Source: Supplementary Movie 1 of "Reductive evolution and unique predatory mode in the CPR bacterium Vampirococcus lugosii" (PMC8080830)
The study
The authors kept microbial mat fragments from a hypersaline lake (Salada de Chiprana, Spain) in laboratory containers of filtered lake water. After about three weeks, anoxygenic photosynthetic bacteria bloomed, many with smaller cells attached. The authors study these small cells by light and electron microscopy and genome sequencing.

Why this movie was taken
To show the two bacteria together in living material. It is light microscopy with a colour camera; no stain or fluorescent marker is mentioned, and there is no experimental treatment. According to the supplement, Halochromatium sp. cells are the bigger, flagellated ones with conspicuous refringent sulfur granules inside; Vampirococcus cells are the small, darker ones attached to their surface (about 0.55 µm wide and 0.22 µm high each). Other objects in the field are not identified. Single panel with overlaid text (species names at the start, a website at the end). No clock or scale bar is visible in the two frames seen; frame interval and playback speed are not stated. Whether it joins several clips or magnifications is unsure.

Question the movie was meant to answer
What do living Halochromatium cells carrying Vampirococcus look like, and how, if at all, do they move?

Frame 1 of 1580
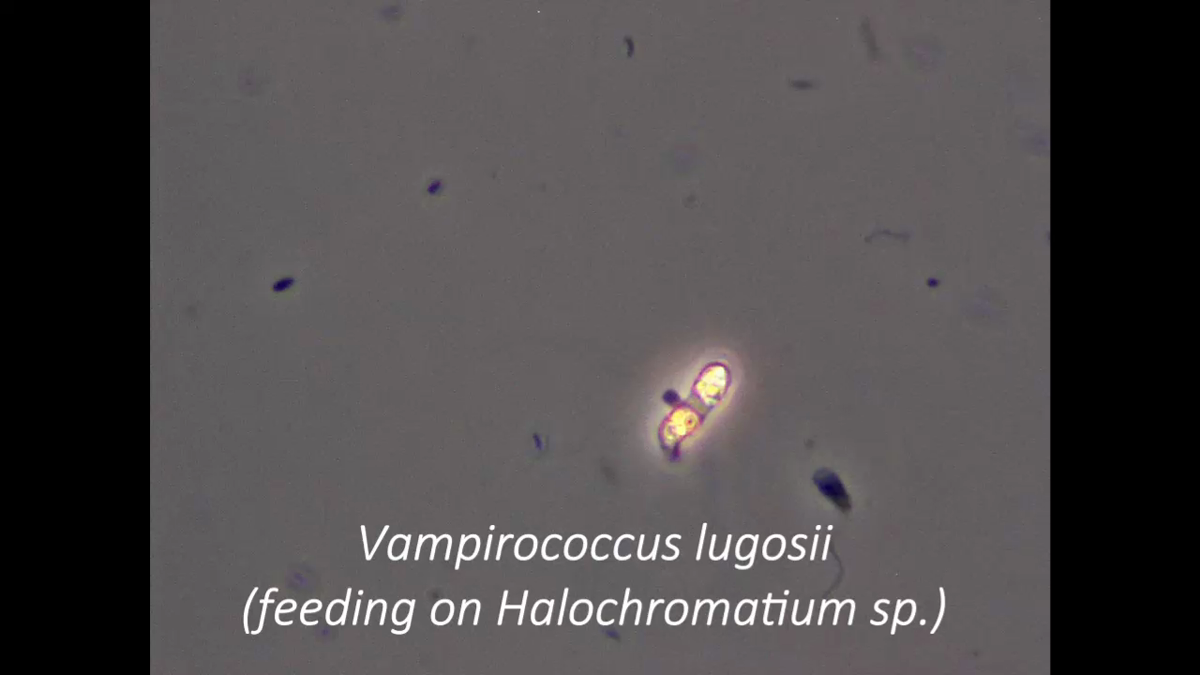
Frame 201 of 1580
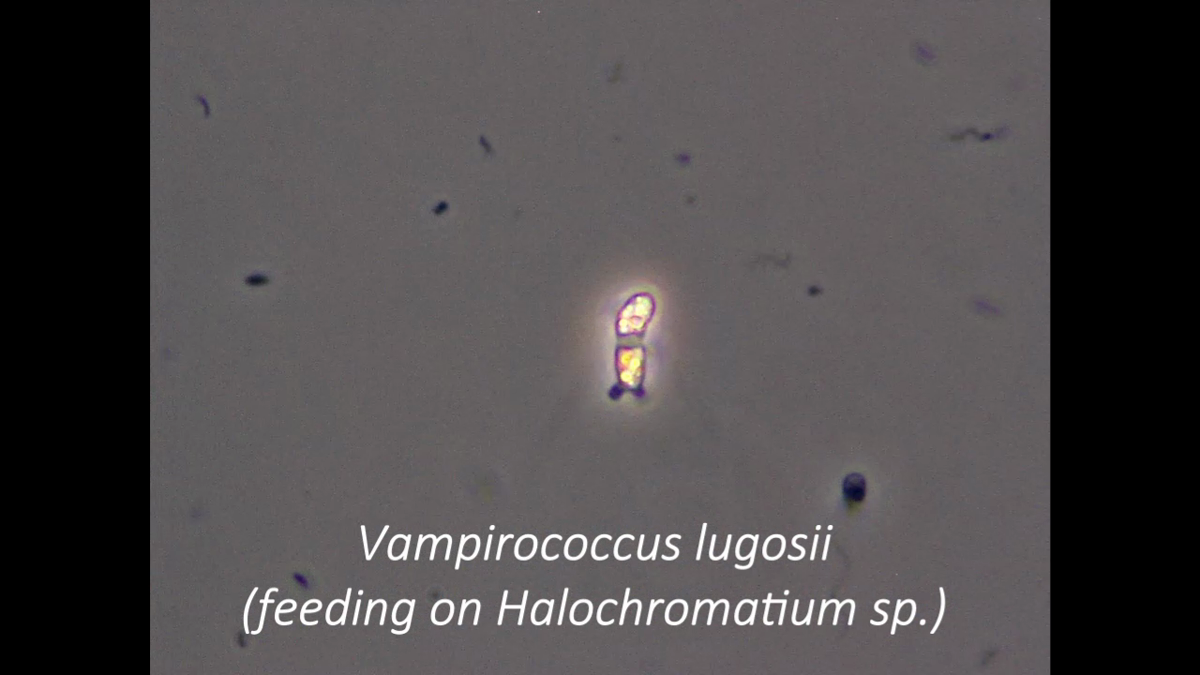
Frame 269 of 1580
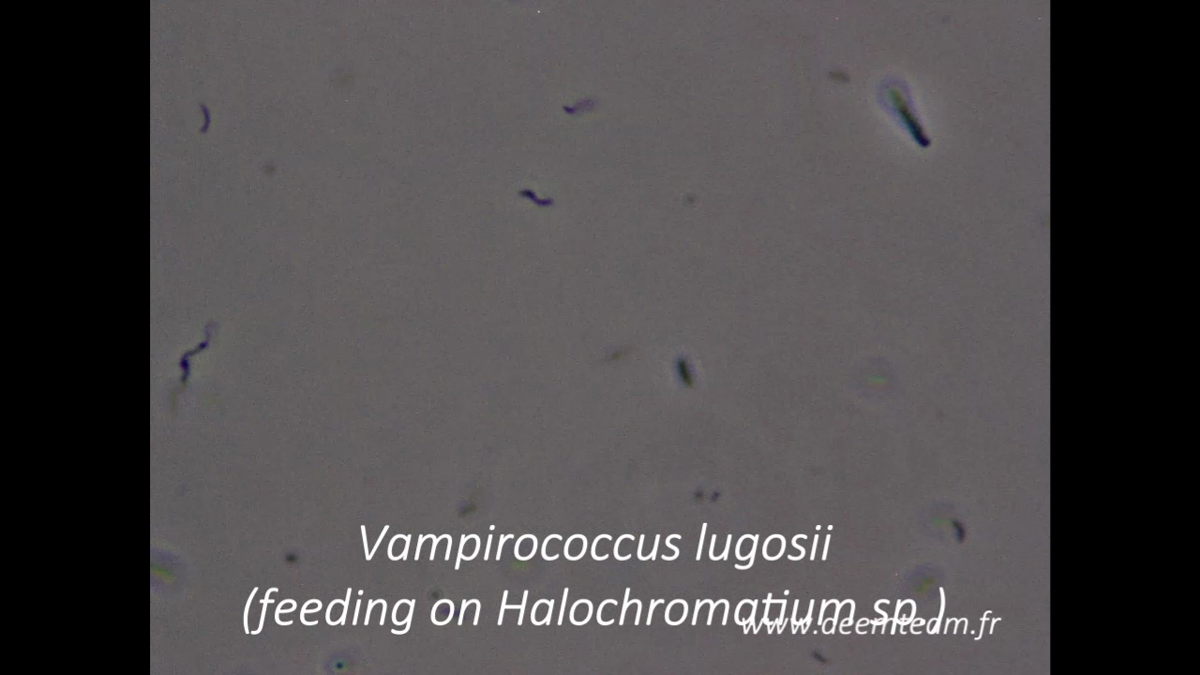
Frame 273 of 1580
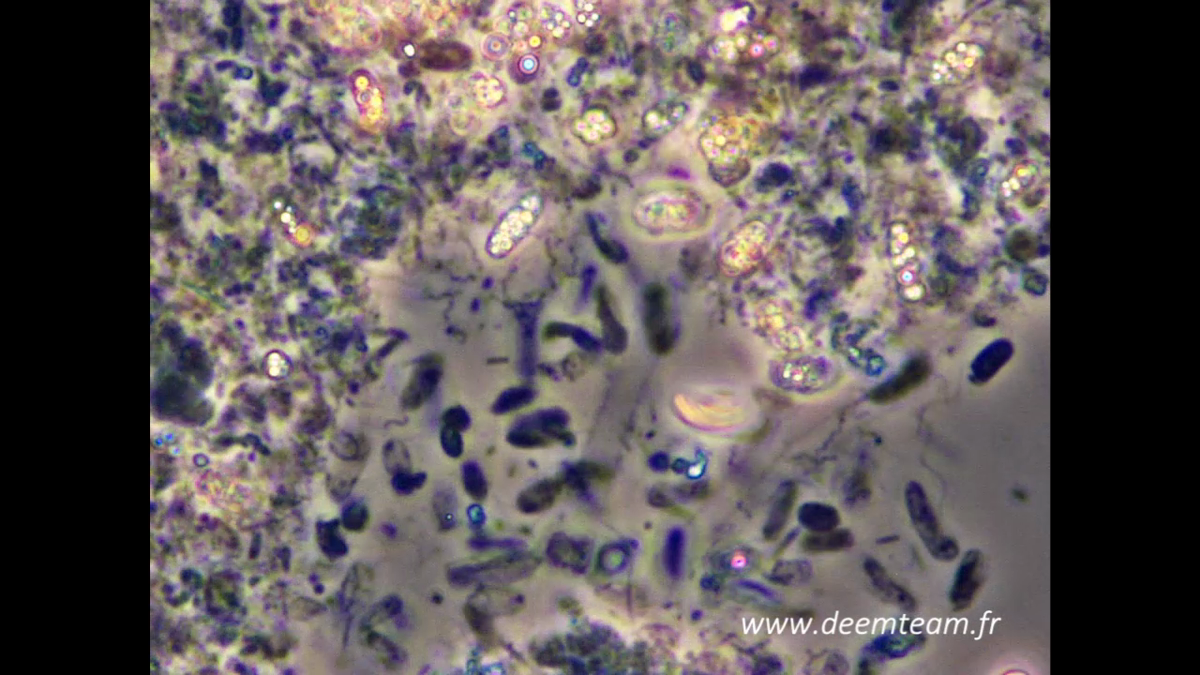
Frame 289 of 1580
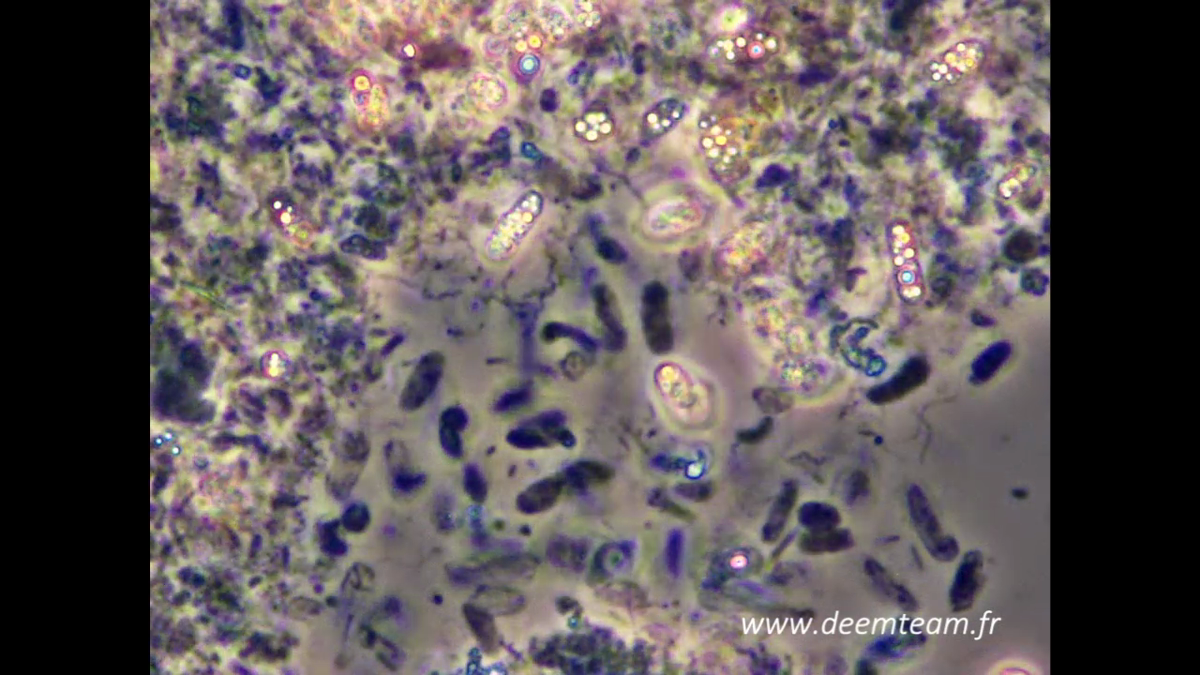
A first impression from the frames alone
The whole polar load sits on one lobe of a joined pair, so division could leave one daughter loaded and one clean. In the first pair, the flank cell near the junction and the two cells at the free end all belong to the same lobe in the clear views (46-226). In the last pair, both prongs stay on one lobe's free end and the other lobe looks clean (1389, 1396, 1486, 1549, 1577). If these are dividing cells, separation would release one apparently uninfected daughter. Unequal inheritance could let the host lineage escape while concentrating Vampirococcus on old poles. Two pairs are too few to exclude chance, the hidden face of the clean lobe is not always seen, and no separation was filmed.

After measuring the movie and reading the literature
The "clean" half carries a small body too
In one of the two filmed pairs of joined host bacteria cited, the half said to be free of attached parasites carries a small dark body that shows as the pair rolls, so the movie does not show that a dividing host hands all its parasites to one daughter.

The first reader proposed that joined, sulfur-filled Halochromatium pairs carry their whole Vampirococcus load on one lobe, so that division would give one loaded and one clean daughter. This would need filmed separation, a way to tell old poles from new, and counts on many hosts. The movie offers none of these. Even as a description it holds in only one of the two pairs cited.

In the first host, three bodies sit on the lower lobe as described. The upper lobe has a dark body too. It is a crisp disc on the right flank at frame 28, blurs at 31-34 and returns on the left flank at 205-235. The darkness dip beside the lobe is -16 to -44 grey levels in these 14 kept frames, never deeper than -2.2 on the opposite flank, and never deeper than -7.3 in 33 other frames. The same test finds the known flank body at a median of -68.5. The body lies about a third of the way along the lobe on both sides, as an attached body rolling with its host would.

Several results count against this reading. The body is absent or too weak to measure in 65 of 79 kept frames, including most of the range the reader cited. At 25 and 37 the dip is only about -10. The body is paler and smaller than its neighbours, 12.5-14.5 px across against 15.7-16.7. Attachment is therefore well supported for this one lobe; identity as Vampirococcus is inferred.

The last host fits the description. Both prongs stay on one free end, and the other lobe shows no flank body in about 26 full views from several roll angles. That was judged by eye, and dark central spots at 1372 and 1393 could hide a body seen face-on. A third pair, clearly constricted, carries one body on a lobe's mid-flank, not a pole.

Visible loads are thus 3+1, 1+0 and 2+0. If bodies land independently, splits at least this uneven arise together about 31% of the time; without the doubtful upper body, 12.5%. Neither calls for a special cause. Clustering would raise both, and Fig. 1e shows three bodies round one end of an unconstricted host.

In the parts read, the source paper reports one or several attached cells, stacks and bridged hosts, and nothing on load per lobe or inheritance. Related work follows epibiont growth on single hosts or finds no preferred landing zone for another epibiotic predator.

Verdict: one pair of three is one-sided with more than one body; no inheritance rule is supported.

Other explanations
1. One-sided inheritance (old pole loaded, new daughter clean). For: last host 2+0 in about 26 full views. Against: first host 3+1; middle host's body mid-flank; separation and pole age never seen. About 0.06 as a rule; for the last host alone it is not excluded.
2. Local clustering: cells released from a stack reattach nearby, so neighbouring bodies are not independent. For: both end bodies of the first host and both prongs of the last share a pole; Fig. 1e shows three bodies round one end of an unconstricted host, a polar cluster without constriction. Against: attachment not filmed. About 0.5, compatible with the best explanation.
3. The upper body is a free bacterium passing. Against: same axial place on opposite sides and persistence at 205-235. For: absent from most frames, but its hidden faces explain this. About 0.06.
4. The upper body is a different small bacterium stuck on. For: smaller and paler. No stain to decide. About 0.1-0.15.
5. Diffraction or sulfur-granule artefact. Against: crisp disc outside the outline at 28; no control frame beyond -7.3. About 0.03.
6. The pairs are two adhering cells, not one dividing. The middle pair has a continuous waist, the first a pale bridge. Division likely, unproven.

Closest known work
Nearest: PMC8080830 (opened in part): same organism and movie, polar and flank attachment and stacks shown in Fig. 1; no inheritance. What is left as new: only that one joined host has bodies on both lobes and one has them on one lobe, a minor descriptive detail.
PMC10633639 (opened in part): time-lapse of fluorescent Southlakia on Actinomyces; separates productive from non-productive adhesion and tracks single-host growth; different CPR lineage; no unequal passing to host daughters in the passages read.
PMC11055950 (opened in part): Bdellovibrio exovorus; 'no preferential landing zone' on prey; a different predator.
PMC4053972 (opened in part): Chlorochromatium, epibionts and central rod divide synchronously; the opposite arrangement.
PMC11104419 (keyword search only, abstract returned): live imaging of a DPANN ectosymbiont.
PMC6792439 (not opened; search abstract): old-pole ageing in E. coli.

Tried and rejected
Automatic two-lobe segmentation: lobes merged or axes flipped; discarded. Difference-of-Gaussians blob list: not discriminating near the bright rim. First outer-band test: dips at the band edge came from lobe curvature; repeated with 0-0.65 of lobe length, then extended to the remaining kept frames up to 202 with a positive control and body sizes, which gave weak or no dips outside 28-34 and 205-235. Hosts at 500-900: no clear two-lobe waist, not counted as pairs. A flank body on the last host's clean lobe was looked for by eye and not found.

